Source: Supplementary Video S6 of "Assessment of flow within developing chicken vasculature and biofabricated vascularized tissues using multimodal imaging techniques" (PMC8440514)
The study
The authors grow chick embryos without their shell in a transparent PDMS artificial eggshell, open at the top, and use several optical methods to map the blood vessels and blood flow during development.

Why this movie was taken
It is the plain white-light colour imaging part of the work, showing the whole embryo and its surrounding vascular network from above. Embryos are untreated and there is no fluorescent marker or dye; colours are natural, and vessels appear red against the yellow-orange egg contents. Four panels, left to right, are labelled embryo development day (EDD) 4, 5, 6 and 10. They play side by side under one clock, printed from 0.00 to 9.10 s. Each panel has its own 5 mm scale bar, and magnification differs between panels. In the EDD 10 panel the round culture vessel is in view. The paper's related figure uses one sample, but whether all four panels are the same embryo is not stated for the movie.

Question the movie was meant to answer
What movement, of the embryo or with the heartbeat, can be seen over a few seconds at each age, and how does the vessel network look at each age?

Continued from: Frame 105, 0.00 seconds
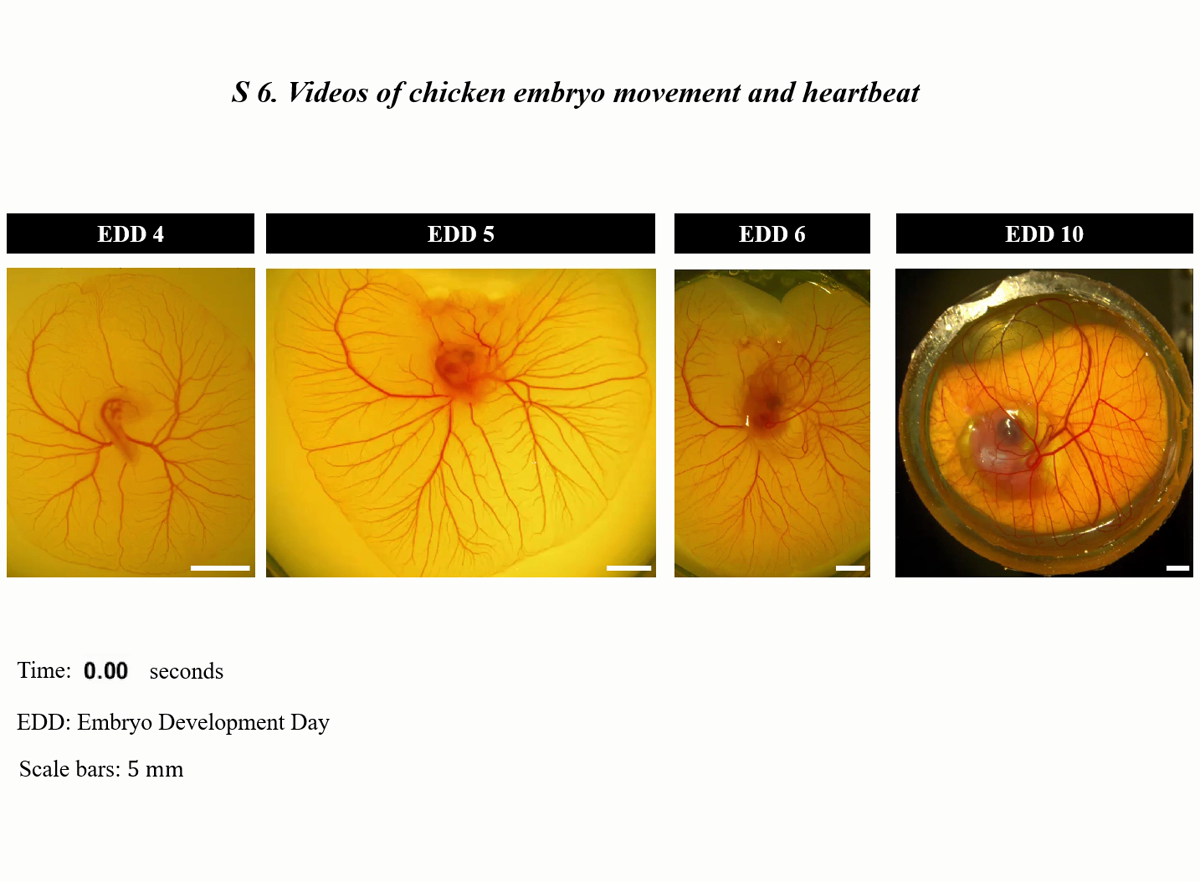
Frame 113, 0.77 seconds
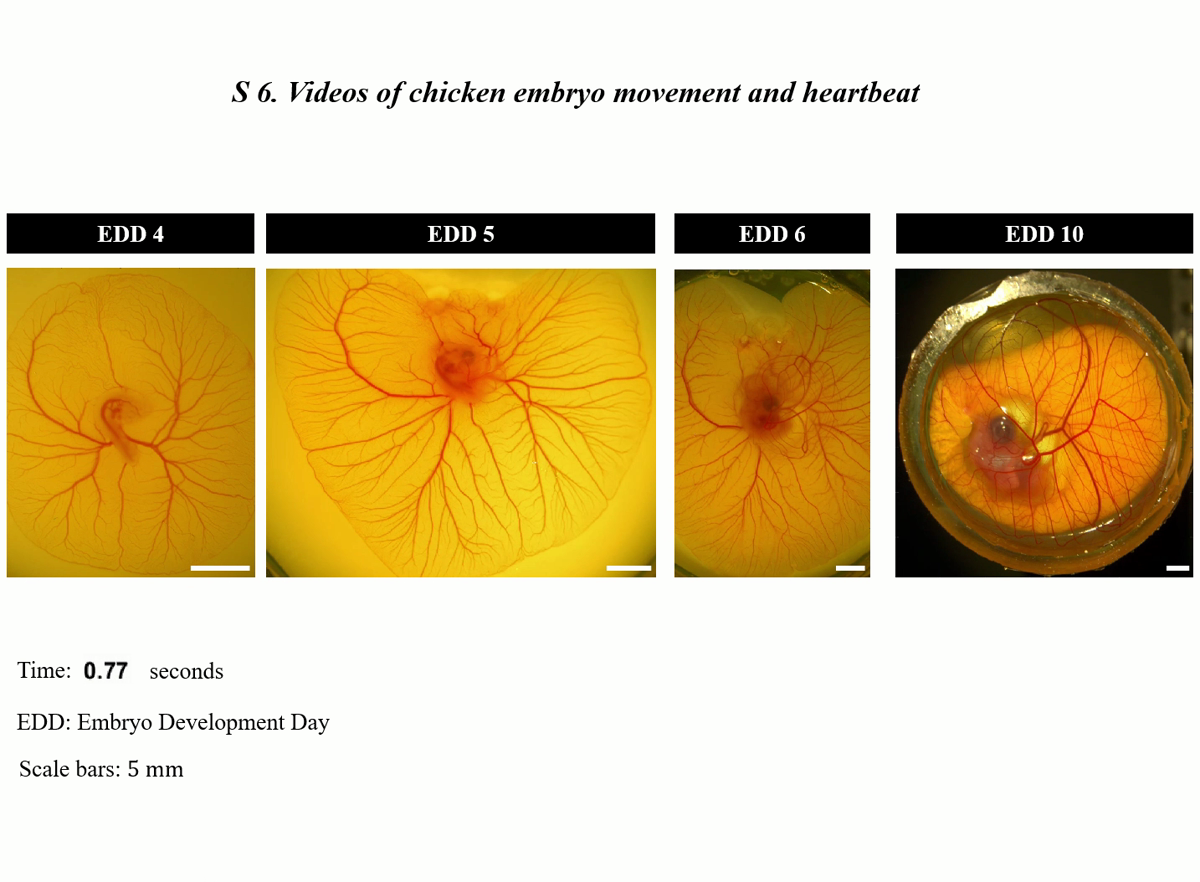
The EDD 10 embryo goes through its first outward excursion again. Because the clock restarted, this is the same event replayed and should not be counted as a fifth excursion. The replay does refine the order of events. The clear zone on the body's far side is already narrowing by 0.30 s, and a pale crescent widens at the head end by about 0.40 s. The pocket around the vessel trunks keeps opening to 0.77 s, as the trunks straighten and splay while their outer branches stay anchored. The eye again ends about 1.2 mm farther from the vessels. This gradual sequence fits amniotic fluid moving around a body pushed by slow amnion contraction, although embryonic muscle could also contribute.

At EDD 6 the eye moves about 0.6 mm away from the vessel tangle as the membrane glint fades, while the outer vessels stay put, consistent with the embryo rolling. The EDD 4 heart completes one beat, its trunk-side chamber filling before its head-side one, and the EDD 5 heart patch darkens and lightens as before.

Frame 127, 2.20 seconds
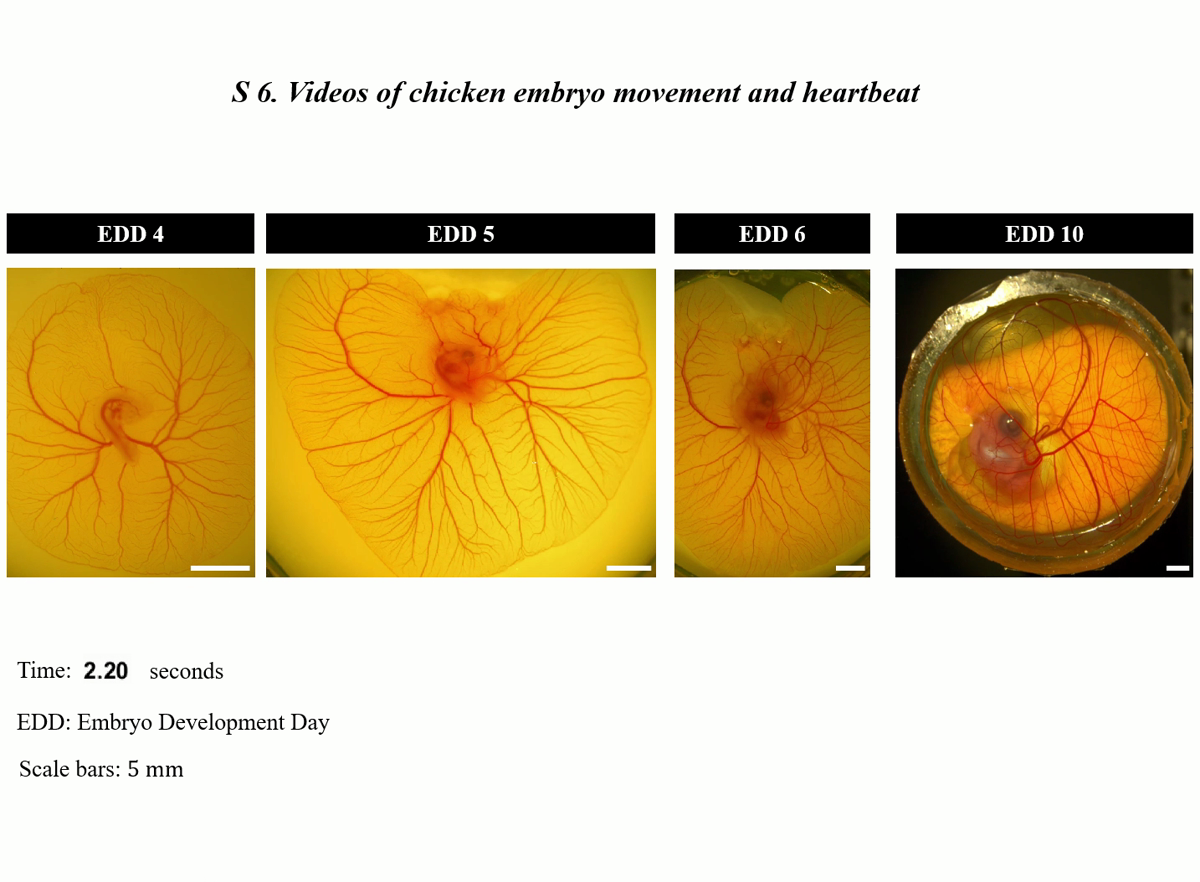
The EDD 10 embryo rocks back toward its large vessels. This is the replayed return half of the first excursion, not a new event. It stays displaced until about 1.6 s, although the far-side clear zone is already beginning to refill. The pale pocket then closes and the taut trunks buckle into loops by about 2.0 s. The far-side zone widens until 2.2 s, probably as amniotic fluid moves back. The eye returns roughly 1.5 mm toward the vessels, mostly after 1.6 s, but drifts about a millimetre toward the head end of the sac. Slack vessels can't pull, so the later movement more likely reflects amnion tension, fluid pressure or embryonic muscle than recoil of the tether. The outer vessels stay anchored.

At EDD 6 the eye travels about a millimetre away from the vessel tangle until about 1.6 s and then about as far toward the notch in the vascular area. The red heart patch comes into clear view beside it by about 1.5 s. The eye and heart shift together and slowly, so a body roll exposes the heart; its filling does not create the spot.

The EDD 4 heart beats twice in this interval and the EDD 5 heart about three times.

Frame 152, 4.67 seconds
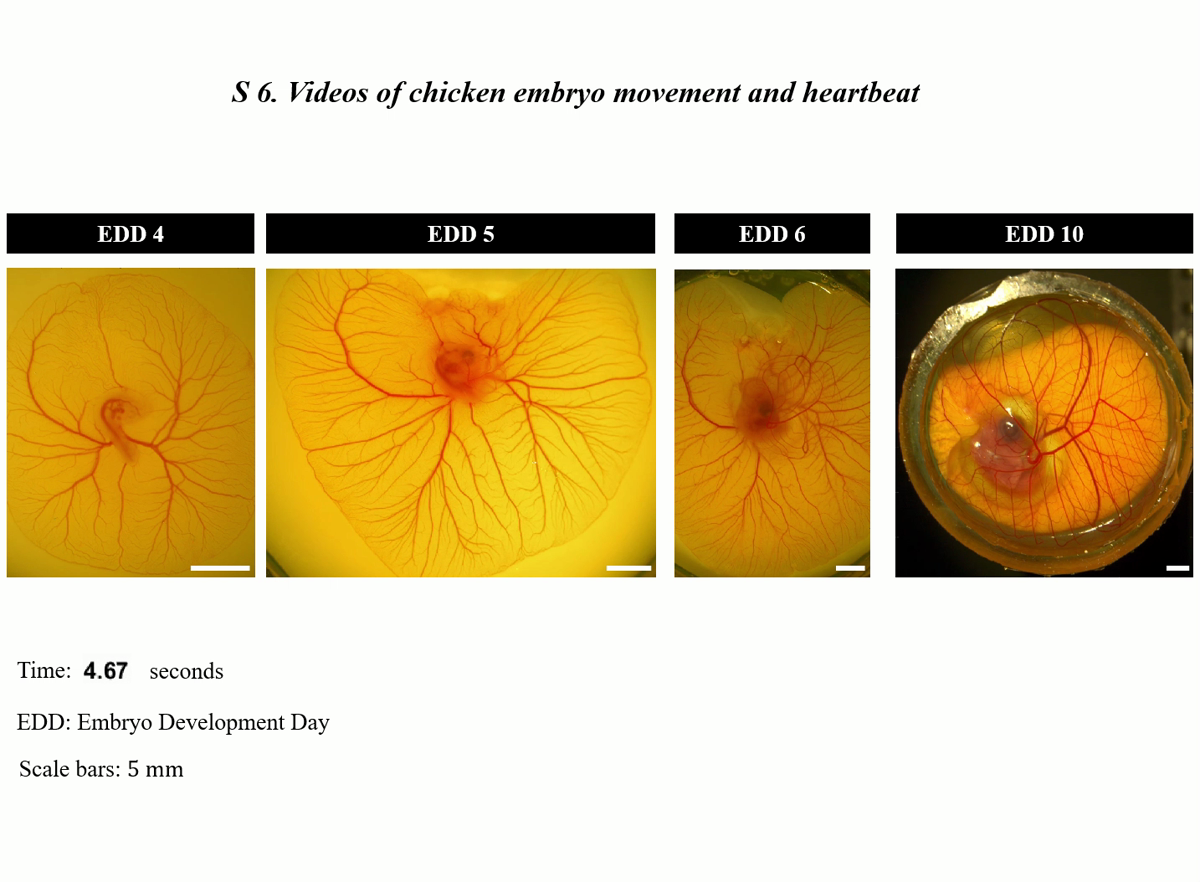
The EDD 10 embryo repeats its second rocking excursion, a replay of the earlier event. A clear space has opened between the head and the vessels by 3.0 s, and by 3.4 s the far-side clear zone has almost gone while the vessel trunks are drawn away from the body. From about 3.6 s the head moves back about 2 mm toward the trunk and the space beside it closes by 4.0 s. As that happens, a different pale crescent opens at the head end, and it is still open at 4.67 s, when the far-side zone is broad. Fluid has therefore moved from beside the head to in front of it and to the far side, and the embryo has not simply regained its starting posture. Uneven amnion contraction could do this, as could a head movement.

At EDD 6, the dark eye moves about 2 mm away from the notch in the vascular area, mostly between 3.4 and 4.4 s, and the red heart patch moves with it while the space between them narrows. This slow build-up is a body roll, not a heartbeat; the heart's faint flicker is several times faster.

The EDD 4 and EDD 5 hearts beat on, about 1.5 and 2 times per second.

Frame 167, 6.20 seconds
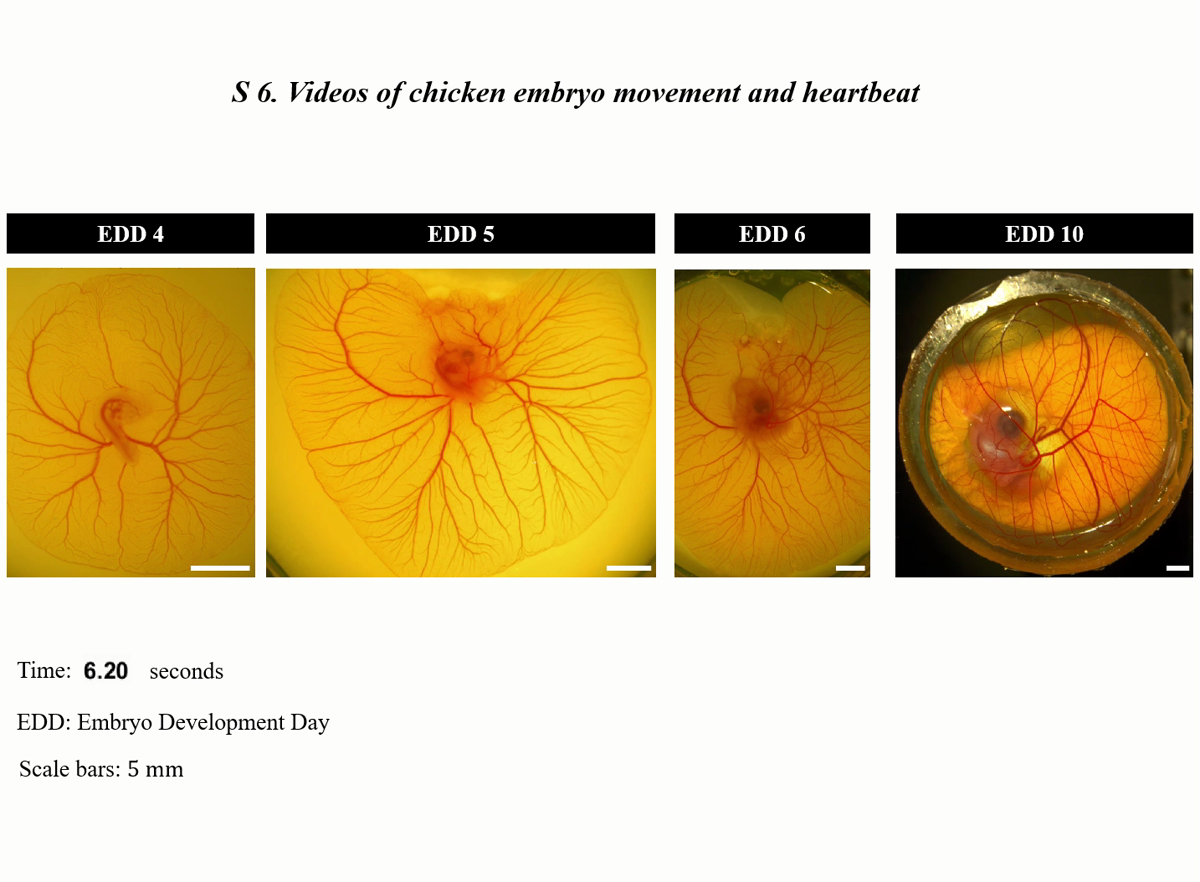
The EDD 10 embryo replays its third rocking excursion, and the opening around it moves in sequence along the body. The crescent at the head end is widest at about 5.2 to 5.5 s. The pocket among the vessel trunks opens from about 5.4 s and is broad by 5.7 s. By 6.20 s the head crescent has shrunk while the trunk pocket stays open, and the clear zone on the far side has almost gone. The eye first slides about a millimetre toward the vessels, by 5.2 s, and then about a millimetre into the crescent, so the head itself closes that space; the outer vessels stay anchored. A contraction spreading across the amnion could shift fluid from head to trunk this way, although a body roll driven by embryonic muscle could look similar. This excursion also begins before the second has fully relaxed, which may help explain the uneven rhythm.

At EDD 6, the eye drifts about 0.7 mm farther from the vessel tangle and half a millimetre back toward the notch, and the red heart patch beside it becomes distinct again, as expected for a roll.

The EDD 4 heart beats about twice in this interval and the EDD 5 heart about three times.

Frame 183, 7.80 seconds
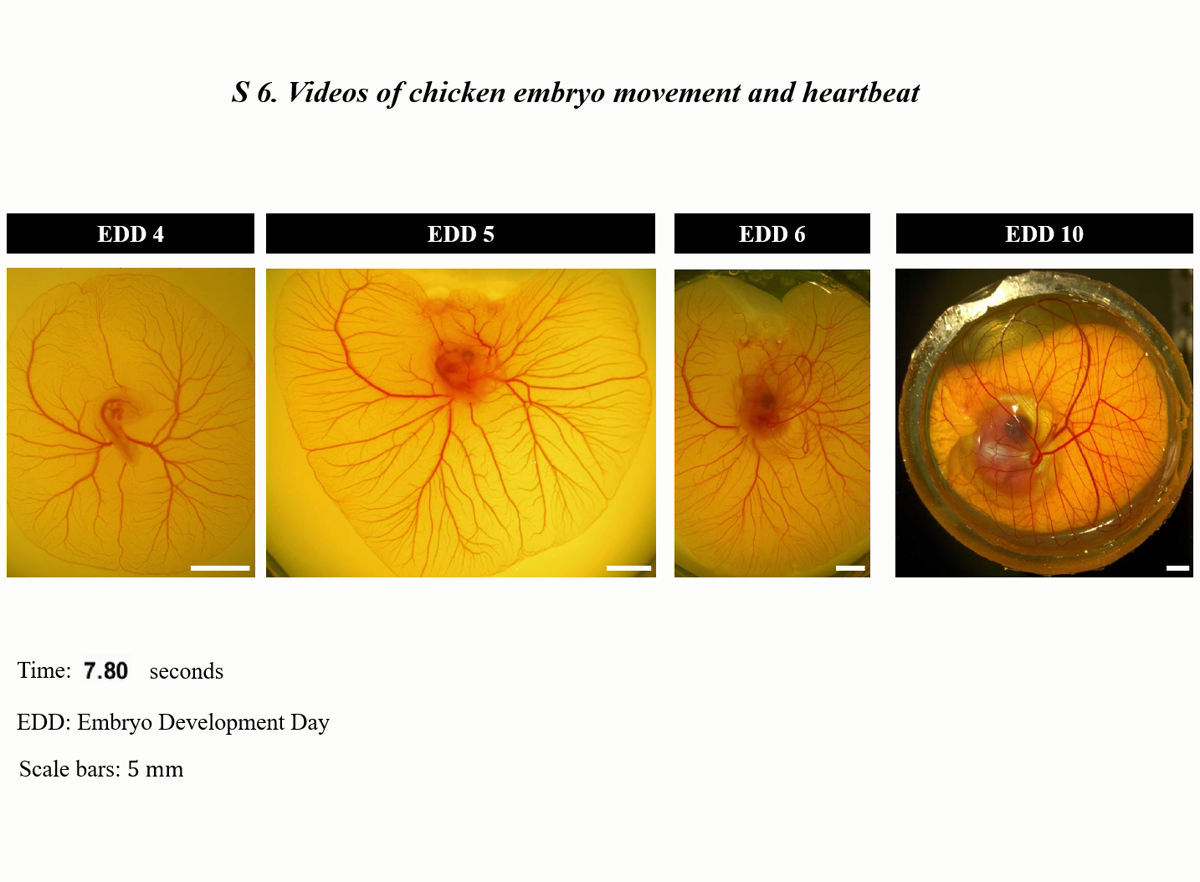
The EDD 10 embryo replays the return half of its third excursion, and the fluid around it seems to move to both the head and the far side. The pocket among the vessel trunks stays open until about 6.7 s, then nearly closes by 7.2 s as the splayed trunks draw together. A clear space between the head and the vessels widens over the same period and is broadest near 7.6 s, while the far-side clear zone returns and bulges broadly by 7.8 s. The amnion probably tightens around the trunk region while relaxing elsewhere, although a body roll could redistribute fluid similarly. The eye moves steadily toward the vessels, by about 1.4 mm in all. After 7.4 s it also drops about a millimetre back toward the trunk, and the crescent at the head end begins to open. Outer vessels stay anchored.

At EDD 6, the eye swings about 1.1 mm toward the vessel tangle, mostly after 7.0 s, and the red heart patch separates from it, consistent with the embryo rolling back.

The EDD 4 and EDD 5 hearts keep beating, about 1.5 and 2 times per second, with no shift of the body.

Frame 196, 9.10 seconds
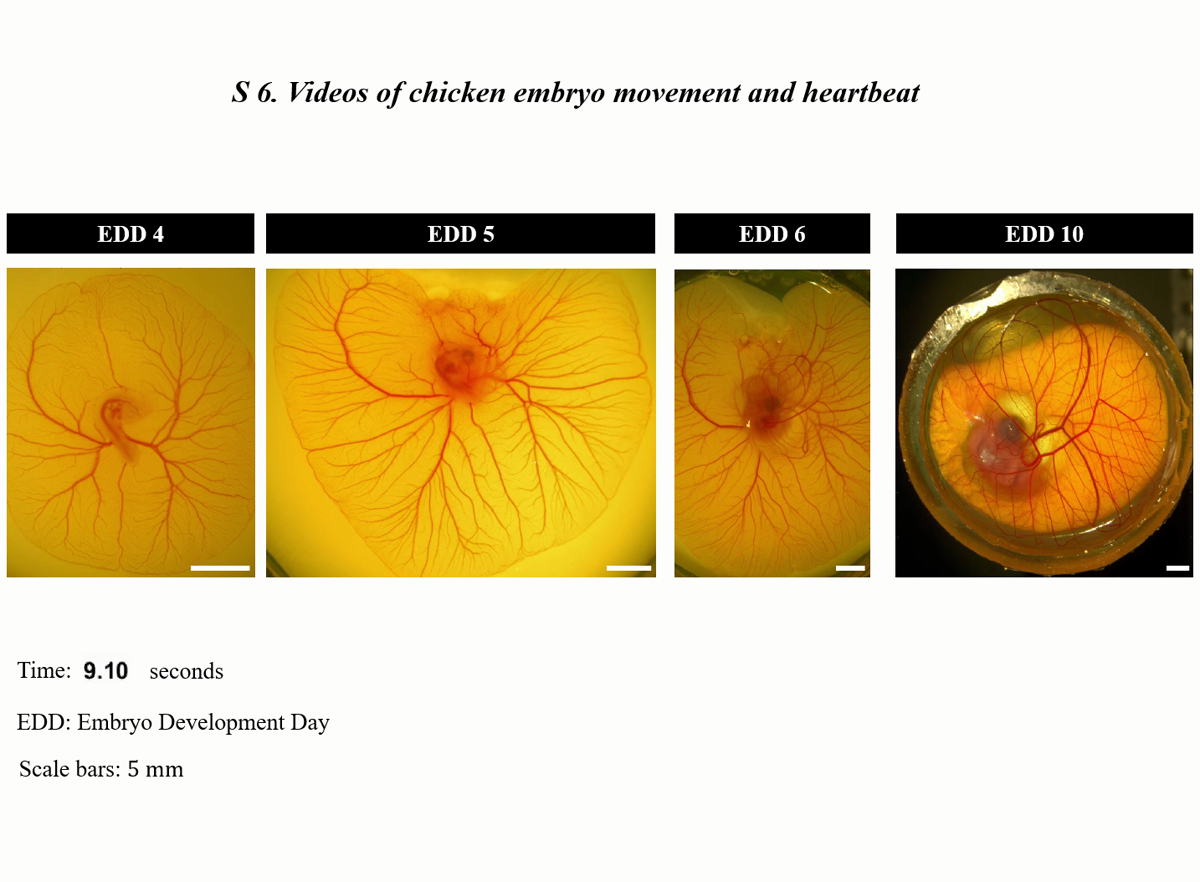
The EDD 10 embryo replays the outward half of its fourth excursion and is still displaced at 9.10 s. The head first moves about a millimetre back toward the trunk, so the crescent at the head end, already partly open at 7.80 s, widens to a maximum near 8.6 s. By 8.4 s the pocket among the vessel trunks is opening, and it keeps widening as the trunks splay and straighten. The far-side clear zone shrinks, probably because amniotic fluid is squeezed across. From about 8.2 s the eye slides roughly 1.5 mm from the vessels and a darker part of the body shows along its lower edge, so the body appears to roll as it slides. As in the third excursion, the head crescent opens before the trunk pocket. This slow build-up still favours amnion contraction, with embryonic muscle possible. The outer vessels stay anchored.

At EDD 6, the eye moves about 0.8 mm farther toward the vessel tangle, almost to its starting place, the membrane glint near the large trunk returns by about 8.4 s, and the red heart patch is distinct beside the eye. The embryo has rolled back to nearly its first posture.

The EDD 4 heart beats about twice and the EDD 5 heart two to three times in this interval.

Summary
The chick heart circulates blood through the yolk sac and, later, probably allantoic vessels, which feed an embryo suspended in amniotic fluid. At EDD 4 the heart beats about 1.5 times per second, its trunk-side chamber filling just before its head-side one. At EDD 5 the heart beats about 1.9 times per second. Neither body shifts. At EDD 6 the whole embryo rolls slowly, its eye wandering over about 2 mm and nearly returning by 9.0 s, while the heart flickers faintly at about 3.2 per second. The EDD 10 embryo rocks most. Its first excursion carried it away from its large vessels by 0.9 s and back by about 2.0 s. A second ran to about 4.2 s, a third from about 5 to 7.8 s, and a fourth began near 8.1 s and was still displaced at 9.57 s. The eye followed a looping path over about 2 to 3 mm, fluid spaces opened and closed around the body, and the nearest trunks spread or slackened while outer branches stayed anchored. The uneven two- to three-second recurrence suggests amnion contraction, perhaps with embryonic muscle. Vessel paths stayed constant. The abrupt changes between 9.63 and 9.97 s were clip restarts, and the second pass replayed the same events.

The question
The movie answers this well for the younger ages. The heartbeat is visible at EDD 4 (compare 0.00 with 0.07 s) and EDD 5, and both passes give the same rates. At EDD 6 the beat is weak and shows only once the body roll is followed. At EDD 10 no beat could be separated from the rocking, which does not mean the heart had stopped. Embryo movement is absent at EDD 4 and 5, slow and about 2 mm at EDD 6 (0.00, 4.17 and 9.00 s), and largest at EDD 10 (0.00, 0.77 and 9.10 s).

The network is answered well, including at 0.00 s. EDD 4 has paired trunks within a rounded border, EDD 5 a broad, finely branched network, EDD 6 a dense tangle beside the embryo, and EDD 10 thick trunks fanning from one side. Differing magnification and uncertain embryo identity prevent growth measurements.

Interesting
The EDD 4 rate is slower than the roughly 2.3 beats per second reported at about this stage in the egg (PMC1480523). Cooling in the open culture could slow the heart, but embryo variation or playback speed could too. My confidence is low. Filming the same embryos at controlled temperatures with the frame rate recorded would test it.

At EDD 10, the crescent at the head end opened before the trunk pocket in the third and fourth excursions (5.2 to 6.2 s and 8.0 to 9.1 s), and a space between head and vessels opened after the third pocket (7.5 s). A contraction may travel around the amnion. My confidence is low, because a body roll could look similar. Tracking marks on the amnion, with embryonic muscle paralysed, would separate them.

The EDD 10 trunks straightened as the body moved away (0.77 s) and buckled on its return. Spare length may protect flow during movement. I am sure of the deformation but unsure of its function. Doppler or speckle imaging synchronised with video could test whether flow changes during stretch.

At EDD 5 and 6, the vascular area is notched near the embryo, whereas the EDD 4 border looks rounded. Uneven expansion of the yolk sac around the head end could produce this, but folding or the culture's shape could too. My confidence is low to moderate. Daily imaging of the same embryos, with the border and head direction mapped, would test it.

